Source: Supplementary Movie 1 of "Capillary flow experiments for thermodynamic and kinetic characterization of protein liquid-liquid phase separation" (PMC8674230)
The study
The authors present Capflex, a method in which a protein sample flows through a thin capillary past a fluorescence detector, to measure phase separation of proteins and peptides in solution. One test protein is Ddx4n1, the intrinsically disordered n1 domain of human DEAD-box helicase-4, purified from E. coli.

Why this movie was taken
It is a microscopy check on the Ddx4n1 droplets, separate from the capillary measurements. There are no cells: the sample is 100 µM unlabelled Ddx4n1 in 20 mM Tris pH 8.0, 100 mM NaCl, 5 mM TCEP. The round objects are phase-separated protein droplets in buffer. Single panel, inverted bright-field microscope, 40x objective, no fluorescent marker, so contrast is only light and dark grey. One frame every 800 ms; the printed clock runs from 0.00 to 84.60 s. Scale bar 5 µm. The temperature during filming is not stated for this movie.

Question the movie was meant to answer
How do the droplets behave over time, and what does this say about their physical state?

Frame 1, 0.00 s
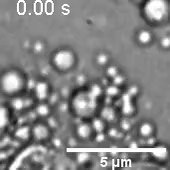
The sample has already separated into two liquid-like phases: protein-rich Ddx4n1 droplets, and a dilute phase of buffer still holding some dissolved protein. Ddx4n1 is a disordered chain. Other work shows that its alternating blocks of charge, and contacts between arginines and aromatic residues, let chains bind one another weakly at many sites. Low salt favours these contacts, and 100 mM NaCl leaves them strong enough to condense the protein. In germ cells, full-length Ddx4 helps build membraneless granules. Here nothing but protein and buffer is needed, and the droplets stand out because dense protein refracts light more than buffer.

The isolated droplets are round, roughly 0.5 to 1 µm across, as expected if surface tension minimises their area; a much larger curved edge at the bottom left probably belongs to a bigger droplet. Many others crowd together, and some form rods, a dumbbell-like chain and a blunt triangle. These could be droplets caught while fusing, droplets touching without merging, or droplets overlapping at different depths.

One frame cannot decide. Roundness alone does not prove fluidity, since a droplet can harden after rounding up. The test is whether touching droplets merge and relax into single spheres, and how fast, or keep their shapes as a gel would.

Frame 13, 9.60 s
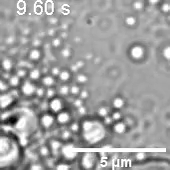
The Ddx4n1 droplets are behaving as liquids: they move, meet and coalesce within seconds. The rods and dumbbell-like chain are not lasting gel-like shapes. By 0.80 s a round droplet about 0.7 µm across sits where the chain was, probably its fused product, although drift may have separated other pieces. The best case is a pair of round droplets in the middle of the cluster, each about 0.8 µm across. They sit side by side from 1.60 s and are still distinct at 5.60 s. By 6.40 s a single round droplet, about 1.05 µm across, stands in their place. Its size roughly fits their combined volume, and it is still round at 8.00 s. Chains must therefore swap weak contacts fast enough for surface tension to merge and round the pair within about 0.8 s, after seconds of waiting side by side. The merging itself was not caught.

Many small, mostly round droplets also fill the left side from about 3.20 s, while larger ones there blur or leave. Drift and settling through the focal plane probably explain much of this; new condensation is possible but unproven.

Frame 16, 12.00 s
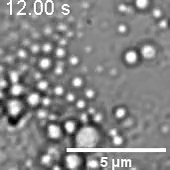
The Ddx4n1 droplets keep meeting, and one contact has probably ended in coalescence. At 9.60 s a small droplet sits on the upper left shoulder of a droplet about 1.1 µm across. It still bulges there 0.8 s later, and by 12.00 s the larger droplet is smooth and round. If they fused, chains at the contact swapped partners freely enough to erase the bulge within about 1 to 2 s. The small droplet could instead have lain above the large one and slid off. Size cannot decide, because the added volume would barely widen the larger droplet.

Contact does not always bring immediate fusion. Two small droplets to its right now touch but remain distinct, perhaps because buffer must first drain from between them. Two larger, isolated droplets have closed from about 1.6 to 0.9 µm between centres, still separated. The main cluster moves rightward while this pair moves leftward, so local flow, not stage drift alone, is probably carrying droplets together.

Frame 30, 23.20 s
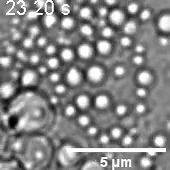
The Ddx4n1 droplets are coarsening by coalescence, and one fusion is caught partway, as expected of a liquid. Near the upper right, three droplets line up as a chain about 1.2 µm long at 16.80 s, form one angular body at 17.60 s, are nearly round with a short tail at 18.40 s, and make a smooth droplet about 0.7 µm across by 19.20 s. Surface tension thus erased a very uneven shape in about 1.6 s. The small touching pair is also replaced by one droplet by 12.80 s. The approaching isolated pair does not fuse: the paler droplet crosses its partner, overlaps it fully at 13.60 s, and emerges on the far side by 15.20 s, neither one larger. They lay at different depths, so overlap is not contact.

Between 19.20 and 21.60 s a pale droplet of about 1.3 µm, already abutted by a brighter one, becomes a disc about 1.7 µm wide, then about 1.9 µm. It probably absorbed neighbours, but those visible seem too small to account for the whole gain if it stayed spherical. Unseen droplets may have joined, or it may be spreading on the glass. The bright spots inside could be trapped inclusions or droplets at another depth.

A pear-shaped droplet near the centre may be mid-fusion.

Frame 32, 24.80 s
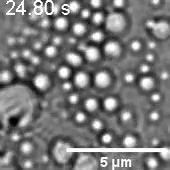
The Ddx4n1 droplets keep being caught in the middle of merging, which strengthens the case for a liquid. Toward the top, a bright droplet about 0.7 µm across joins a paler neighbour through a neck at 24.00 s. By 24.80 s one round disc, just under 1 µm wide, replaces them, so chains can flow and surface tension can round the product within about 0.8 to 1.6 s. The earlier pear-shaped droplet also relaxes to a slight oval, supporting fusion. Near the lower edge, two pairs each become one round droplet of roughly combined volume.

A new oblong droplet in the cluster points along the line to a neighbour that has vanished, so it is probably still relaxing.

The merged product is paler than its bright parent, and so was the larger droplet that formed from two bright ones at 6.40 s. Paleness may therefore simply reflect how a larger droplet bends light, and it is weak evidence for flattening on the glass. The large droplet at the right edge also pales as a small one reaches it, perhaps through overlap.

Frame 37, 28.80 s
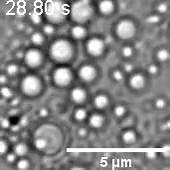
The Ddx4n1 droplets keep coarsening, with successive stages of coalescence now visible in the same droplets. The oval droplet in the cluster meets its right-hand neighbour, forming a two-lobed body at 25.60 s; by 26.40 s this is one round droplet about 0.9 µm across, roughly their combined volume. Just below, another pair gives a tilted oval at 26.40 s that is nearly round 0.8 s later. Chains must therefore exchange contacts fast enough for surface tension to finish rounding in about a second. The fresh product then fuses again: between 28.00 and 28.80 s its left neighbour disappears and it widens to about 1.1 µm.

Near the lower edge, two pale droplets become a single disc by 25.60 s. A small droplet lies within its outline at 28.80 s, probably at another depth, since one fused liquid should show no boundary.

Droplets and buffer brighten together at 26.40 s and fall back 0.8 s later. This is a change of exposure across the whole frame, so it says nothing about the height or shape of the pale droplets.

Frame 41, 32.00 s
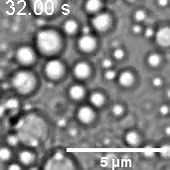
The Ddx4n1 droplets show further fusions caught partway, as a liquid should. The large droplet near the top of the cluster and its small upper-left neighbour are separate at 30.40 s, form a single teardrop at 31.20 s, and by 32.00 s are nearly round, with only a slight corner left. Curvature raises the pressure more in the smaller droplet, so its protein probably drained into the larger one as chains exchanged contacts. Most of this shape change took under 1.6 s; the corner shows that rounding is not quite complete. To the right, another droplet carries a pointed tip at 29.60 and 30.40 s and is round by 31.20 s, probably after taking in a very small neighbour.

Below, a long-touching pair becomes one droplet by 31.20 s. At about 0.85 µm, it fits their combined volume, so the delay lay before fusion, not in the flow afterwards. Two large pale droplets at the top also merge by 30.40 s, and the lower-left cluster droplet probably absorbs a small neighbour by 32.00 s.

A bright spot keeps changing position within the large pale droplet's outline, which fits a droplet at another depth.

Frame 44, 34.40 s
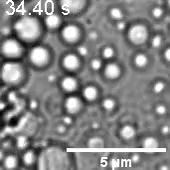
Surface tension finishes one Ddx4n1 fusion while others continue. The teardrop's last corner is gone by 32.80 s, so most of its rounding took about 1.6 to 2.4 s. It stays round at 33.60 s, then a small bright droplet indents its upper left outline at 34.40 s, perhaps the start of another fusion or only overlap. At the top, two droplets give a single disc about 1.1 µm wide by 32.80 s, close to their combined volume.

Two large droplets at the cluster's left stay separate, their facing edges now flattened. A thin buffer film may be delaying fusion, though overlapping dark fringes could exaggerate the flatness.

The cluster drifts about 0.7 µm, while the large pale droplets at lower left move less, by about 0.3 µm for the nearer one. They may touch the glass or lie in slower flow close to it; this does not show which. Beside them, round droplets give way to a winding bright shape around a nearly stationary dark spot. It may be droplets merging around trapped buffer or a particle; whether it rounds up will test this.

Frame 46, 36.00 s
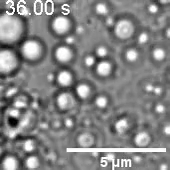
The Ddx4n1 droplets coarsen further, and a droplet that resisted one neighbour has apparently fused with another. At the cluster's left, the upper droplet of the flat-edged pair disappears by 35.20 s, while the large droplet above widens from about 1.2 to 1.5 µm and loses its indentation. Its volume gain roughly fits having absorbed that droplet, perhaps with small neighbours. The lower partner barely grows and is round again, so its flattening was reversible. Rupture of the buffer film, rather than protein flow, probably set which pair fused first.

The winding shape becomes rounder around the stationary dark spot, as liquid enclosing a particle or trapped buffer would, though its bright lobes remain unresolved. The large pale droplet nearby gives way to a broader curved outline that fades by 36.00 s; spreading on glass is possible, as is leaving focus.

At the right, one oblong droplet resolves into two small ones. Surface tension opposes spontaneous splitting, so this was probably a touching or overlapping pair turning into view.

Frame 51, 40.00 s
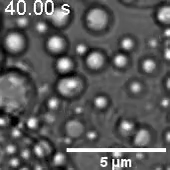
Coalescence has turned the winding body at lower left into a liquid Ddx4n1 droplet. Its lobes become one rounded body by 37.60 s, which is about 1.8 µm across at 39.20 and 40.00 s and so grows little after rounding. Surface tension has thus erased a very irregular shape within seconds, as a gel would not allow. The dark spot stays fixed while the droplet shifts about 1 µm upward, leaving the spot at its lower edge. It is therefore more likely a particle stuck to the glass than trapped buffer, and this droplet is not firmly pinned.

In the cluster, two droplets that had long touched are still separate at 39.20 s, but form a smooth oval about 1.2 by 0.95 µm at 40.00 s. Contact persisted for seconds, whereas merging took under 0.8 s, so a draining buffer film probably sets the pace. Another pair fuses by 37.60 s.

Overlap can mislead: a small droplet seems to cross a pale one at lower centre and emerge beside it. The small pair at right separates further, confirming two droplets.

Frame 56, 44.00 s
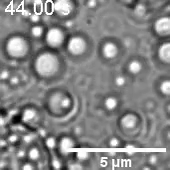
Coalescence is now consolidating the Ddx4n1 cluster. Surface tension rounds the smooth oval within 0.8 s, and by 41.60 s the round droplet touching it from above has merged with it, giving a disc about 1.15 µm across, close to their combined volume. Nearby, two small droplets vanish against larger ones by 41.60 and 42.40 s. In the second case the small droplet seems to sink into its host over about 1.6 s, leaving it smooth, as absorption would, although overlap may have come first.

The pair to the right shows the two rates again. They touch from about 40.80 s and are still distinct at 43.20 s, yet one round droplet of about their combined volume has replaced them by 44.00 s. Contact is slow, probably through film drainage, whereas flow is fast.

The 1.8 µm droplet drifts out of view away from the fixed dark spot, confirming it is not pinned. Overlap still misleads: a bright droplet changes position within a pale disc's outline without merging.

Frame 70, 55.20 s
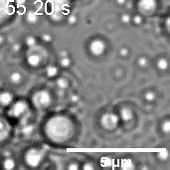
The Ddx4n1 droplets keep coarsening as liquids, and one probably wets the glass. At 44.00 s the pale droplet below the cluster still has a strong dark rim; by 44.80 s it is a faint disc about 1.4 µm wide, and its contrast falls further by 46.40 s. A droplet overlapping it stays sharp, so spreading into a thin cap explains this better than defocus. It stays in place as others drift. From about 50 s passing droplets hide most of it, though arcs of its outline remain.

Fusion is fast meanwhile. By 45.60 s two neighbours of about 0.8 to 0.9 µm, with a smaller one, give a droplet of about 1.2 µm. By 46.40 s two more pairs, distinct 0.8 s earlier, have merged: one at left into about 1.4 µm, close to combined volume, and one at right, whose facing edges had flattened, into about 1.3 µm. At lower left a droplet grows from about 1.2 to 1.35 µm between 53.60 and 55.20 s as its 0.8 µm neighbour vanishes, probably by absorption. A close pair at lower right remains distinct.

Beside the fixed dark spot, droplet material often looks angular, perhaps because adhesion opposes rounding. Small droplets flow in, so their number does not measure coarsening.

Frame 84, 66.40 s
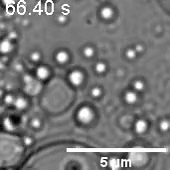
The Ddx4n1 liquid now seems to exist as two populations, droplets suspended in flowing buffer and flat protein held on the glass. The pale disc that formed near 45 s shows clearly again from 57.60 s, about 1.6 µm wide and in the same place, while neighbours drift leftward past it and the dark spot stays fixed. A droplet of roughly 0.9 µm comes in from the right at 60.00 s, lies within its outline at 62.40 s, then emerges at its upper left by 64.80 s, moving with the flow. It therefore probably passed above the disc without fusing. The disc's slightly angular outline could mean a contact line pinned to the surface, without implying a gel, but its sharpest corner points between two droplets whose dark rims may shape it.

Below, a much broader edge, curved like a body some 5 µm wide, barely moves from about 60 s. A long curved edge had already run along the lower left since about 40 s. Whether this is a very large droplet or a wetted pool is undecided. A large droplet skirts it without visibly merging.

The earlier close pair drifts apart instead of fusing, so proximity alone was not enough. Outflow now thins the cluster, so fewer droplets do not by themselves show coarsening.

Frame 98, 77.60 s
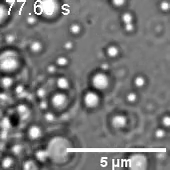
Coalescence of Ddx4n1 continues in steps. A close pair at right is replaced by one droplet by 68.00 s, and that droplet then drifts left and probably fuses with another from the cluster, giving a round droplet of roughly combined volume by 76.00 s. One of its parents had touched a third droplet from about 70.40 s without merging, and that neighbour remains distinct, consistent with fusion being delayed by a buffer film. Near the lower edge a pale droplet about 1.15 to 1.2 µm across, which has travelled nearly 4 µm leftward, abuts a bright one of about 0.7 µm at 76.00 s; by 76.80 s one round droplet of about 1.35 µm replaces them. A pale droplet can thus be free and still fuse.

A small droplet crosses the first product in the opposite direction between about 70.40 and 73.60 s and emerges separately, so droplets probably travel in opposing flows at different depths. The pinned disc's faint outline also persists for 11 s beneath an unmerged droplet, supporting wetting. The edge of the 5 µm body withdraws and is gone by 72.00 s, so it need not have been attached to the glass. Inflow refills the left side.

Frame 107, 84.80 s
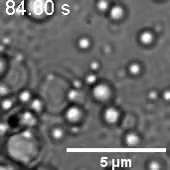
Ddx4n1 remains liquid to the end of the movie, and fusion is still limited by what happens at contact rather than by flow of the protein. Near the upper right, the dumbbell-like pair becomes one round droplet by 78.40 s. At about 0.57 µm it matches their combined volume, and surface tension keeps it round as it drifts on. By contrast, the larger central pair that had long been close rotates and separates, its centres moving from about 1.0 to 1.3 µm apart. Its contact was therefore not a permanent bond, as a sticky gel might form.

The large pale droplet at lower left probably absorbs an abutting neighbour by 78.40 s. It then moves leftward while bright droplets above drift rightward and downward, supporting opposing flows at different depths. Unmerged droplets slide off the pinned disc by about 81.60 s and leave its faint outline in place, some 40 s after it formed, as expected of protein wetting the glass. A second faint outline shows at the left. Material beside the dark particle stays irregular, perhaps from adhesion or overlap.

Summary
Ddx4n1 forms a protein-rich phase that behaves as a liquid. Its disordered chains probably hold one another through many weak contacts, as other work on Ddx4 indicates [PMC4352761]. Because these contacts keep exchanging, surface tension can reshape the droplets. At 0 s many droplets are already present, some crowded into rods and chains, and these shapes are gone by 1.60 s. Droplets then coarsen by meeting and fusing. A chain of three becomes a sphere (16.80 to 19.20 s), a necked pair becomes one disc (24.00 to 24.80 s), a teardrop rounds up (31.20 to 32.80 s), and a winding body becomes rounded (34.40 to 37.60 s). Some pairs stay side by side for seconds before fusing, then merge within about a frame, so contact rather than protein flow seems to set the pace. Others only cross at different depths and separate. Flow carries droplets in and out of view, so droplet counts do not measure coarsening. Near 45 s one droplet becomes a faint disc that then stays in place to the end, which suggests protein wetting the glass. Fusion is still seen at about 78 s.

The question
The movie answers this clearly in kind and partly in quantity: the droplets are liquid, not gel or solid. The best evidence is partly merged shapes relaxing to round ones: the chain at 16.80 to 19.20 s, the neck at 24.00 to 24.80 s, the two-lobed body at 25.60 to 26.40 s, the teardrop at 30.40 to 32.80 s, and the oval that rounds between 40.00 and 40.80 s. Several products roughly match their parents' combined volume. Rounding of micrometre droplets takes about 1 to 2 s or less, but 0.8 s frames often miss the merger itself. Viscosity, surface tension and chain exchange are not measured here; in other work, half the fluorescence of a 10 µm Ddx4 droplet recovered in about 1 min [PMC4352761]. Overlap makes some events uncertain, and 85 s cannot exclude later hardening.

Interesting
1. Contact often outlasts fusion: one pair sits side by side from 1.60 to 5.60 s and is one droplet at 6.40 s, another touches for seconds, then merges in under 0.8 s by 40.00 s, while a third separates unfused by 84.80 s. A draining buffer film or surface charge may delay fusion. I am fairly confident of the delay, less of its cause. Optical tweezers with varied salt and measurements of droplet surface charge could test it.

2. Protein probably wets the glass: a droplet with a strong rim at 44.00 s is a faint, wider disc by 44.80 s, and the outline stays put for 40 s while unmerged droplets pass over it. Sharp droplets beside it argue against defocus. In other work Ddx4 droplets beaded on siliconised glass, and calcium made them spread [PMC10935546], so the surface probably matters. Confocal stacks of labelled protein on bare and passivated glass would decide, and would show whether surfaces remove protein.

3. Material beside the fixed dark particle often stays irregular (55.20 and 84.80 s), although a droplet there rounded at about 40 s. Adhesion or local ageing could oppose rounding. My confidence is low because droplets overlap there. Photobleaching recovery near and far from added particles could separate slow exchange from adhesion.

